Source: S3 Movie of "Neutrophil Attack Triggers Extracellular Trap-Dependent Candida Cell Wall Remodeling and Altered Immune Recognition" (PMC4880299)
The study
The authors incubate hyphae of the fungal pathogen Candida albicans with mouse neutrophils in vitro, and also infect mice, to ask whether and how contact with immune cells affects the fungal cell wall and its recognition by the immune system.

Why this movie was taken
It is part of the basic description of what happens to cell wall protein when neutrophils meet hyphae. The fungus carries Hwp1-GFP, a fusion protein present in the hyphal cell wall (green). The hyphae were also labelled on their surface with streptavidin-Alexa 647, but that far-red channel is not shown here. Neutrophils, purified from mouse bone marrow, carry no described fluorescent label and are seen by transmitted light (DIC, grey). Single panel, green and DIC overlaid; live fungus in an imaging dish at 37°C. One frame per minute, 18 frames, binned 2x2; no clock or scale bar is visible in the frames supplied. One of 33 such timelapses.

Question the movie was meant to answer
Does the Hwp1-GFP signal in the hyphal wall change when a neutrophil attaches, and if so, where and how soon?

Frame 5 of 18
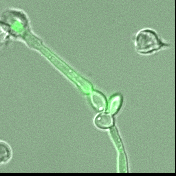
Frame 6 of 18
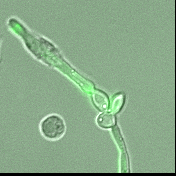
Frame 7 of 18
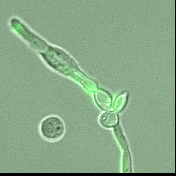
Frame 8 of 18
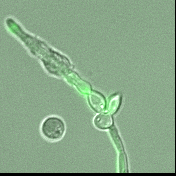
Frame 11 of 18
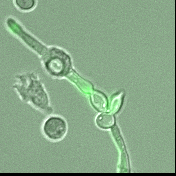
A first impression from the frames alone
Hwp1-GFP loss at the apex runs only while a neutrophil is on it: fall, pause, second fall. Frames show the apical signal dropping between frames 5 and 6 after a neutrophil enclosed it. It then stays roughly level while the apex is bare (about frames 7-12) and drops again when a second neutrophil reaches it (frames 13-15). One patch of wall thus serves as its own on-off-on test. Inference: the agent acts only in close apposition and stops within about a minute of release, which fits a short-lived oxidant or enzyme held in the cleft better than a soluble or stably bound one. Overlying cells distort the signal in frames 5, 13 and 14, but the bare frames before and after them still show the steps.

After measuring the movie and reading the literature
Fungal wall fluorescence falls twice, pausing between neutrophils
At the tip of one Candida hypha a fluorescent wall protein dimmed after one immune cell covered it, stopped dimming a few minutes after that cell moved off, and dimmed again when a second cell arrived, although part of each fall happened while the tip looked wholly or partly bare.

What is untested comes first: this is one hypha tip and two neutrophil visits, with no inhibitor, mutant or faster imaging at this site, and none of the five movies opened gives a second case of a cell enclosing the wall, leaving and being replaced. The mechanism is therefore inference.

When a mouse neutrophil closes over a Candida hypha, wall protein beneath it loses fluorescence; the source paper plots this for two minutes. The first reader saw more at one tip: a fall, a pause while the tip was bare, and a second fall under a second cell.

The two falls are real in this tip. I used the green-only S4 file, the same timelapse without clipping, and divided the tip by three untouched parts of the fungus. It reads 0.97 in frame 5, when fully enclosed, so a cell on top does not simply hide it. It falls to 0.58 by frame 7, lies at 0.53-0.56 in frames 9-12, then falls to 0.34 by frame 15 and 0.26 by frame 18. A smooth two-part decay with matching noise reproduced this preference for a pause in 0 of 150 simulations, though I chose the pause model after seeing the data. Region size, gamma, shading and bleaching do not explain it. A tip swing between frames 5 and 6, in one focal plane, may add to the first step.

The strict claim, loss only while a neutrophil is on the tip, came out against. Transmitted light shows a bare collar in frame 6, yet it loses another 17.5% by frame 7; 2 of 6 bare intervals fall beyond noise. All three intervals after frame 15 also fall, with the second cell only beside or partly over the collar. The pause is about three minutes, not six.

The best reading is a local dose that runs out one to three minutes after the first cell moves off. A long-lived wall-bound agent or a soluble one filling the dish fits poorly. Saturation of an accessible pool is the main rival and is not excluded. Oxidant and enzyme cannot be told apart here; the paper's mutants favour the oxidase, but for streptavidin.

A brief brush in S8 caused no loss beyond about 1.5%, while the same measure finds the attacked site falling almost to zero. That agrees with enclosure being needed, from one brush.

Fig 1E appears to use this hypha, tip outside the box, ending at T+2; Fig 5C also ends at T+2. The nearest other work shows probe oxidation in bacteria within seconds of engulfment. What is new is one later time course: a modest extension of a known contact-limited effect.

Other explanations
1. Continuous decay or bleaching: rejected for this tip.
2. Focus, tilt or shading: mostly rejected (ROI radius, steady sharpness to frame 15, frame 5 undimmed while covered). Against me: the tip swings 4-6 px between frames 5 and 6 and there is one focal plane. About 10% likely as the main cause.
3. Saturation: the first dose used up an accessible pool, so the curve flattens whether or not the cell has left; the second cell, or a different act such as NET release, reaches a deeper pool. About 30% likely as the reason for the pause; the movie does not separate it from release.
4. Reversible acid quenching of GFP: unlikely, no recovery over frames 6-12.
5. Coincidence in one hypha: cannot be excluded with n = 1.

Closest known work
Nearest: PMC4880299 (source; opened, passages and figures): same reporter, contact-site loss over 2 min. Left as new: the later time course of one tip after the first cell leaves and a second arrives.
PMC5839695 (opened, passages): roGFP2 in bacteria is oxidised within seconds of engulfment by neutrophil-like cells and stays reduced before uptake; NOX2-dependent, HOCl the main agent; mentions GFP bleaching in phagocytosed bacteria. Same: action limited to enclosure. Differs: bacteria, cytoplasmic probe; no release and re-attack in the passages read.
PMC12256248 (opened, passages): neutrophil swarming on C. albicans hyphae; no wall-protein kinetics in the passages read.
PMC7184738 and PMC5815619 (search abstracts only, not opened): swarming restricts Candida through MPO and NADPH oxidase; contact-dependent neutrophil killing of Trichomonas by trogocytosis.

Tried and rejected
Against or uninformative: loss in bare intervals 6-7 and 8-9 and through 15-18. Shaft bins at 38-54 px were too near the floor to test a pause; bins at 6-22 px level off in frames 9-11 but are dim (null SD 0.3-0.4 count against 10-16 at start) and adjacent to the collar, so not independent.
S7/S8 brush-past, frame 3 only: contact/neighbour ratio 1.007 during and 0.984-0.986 after, no loss beyond about 1.5% (1 of 1 brush, a touch rather than an enclosure). The same measure finds a visible case: the attacked S8 site falls from 400 to 3 over frames 12-16 while distal wall goes from 557 to 394; in S2 the attacked site goes from 28 to 1.8 in one frame.
Smooth decay models, ROI size, gamma and cell shading tested. The S3 overlay was clipped and replaced by S4.

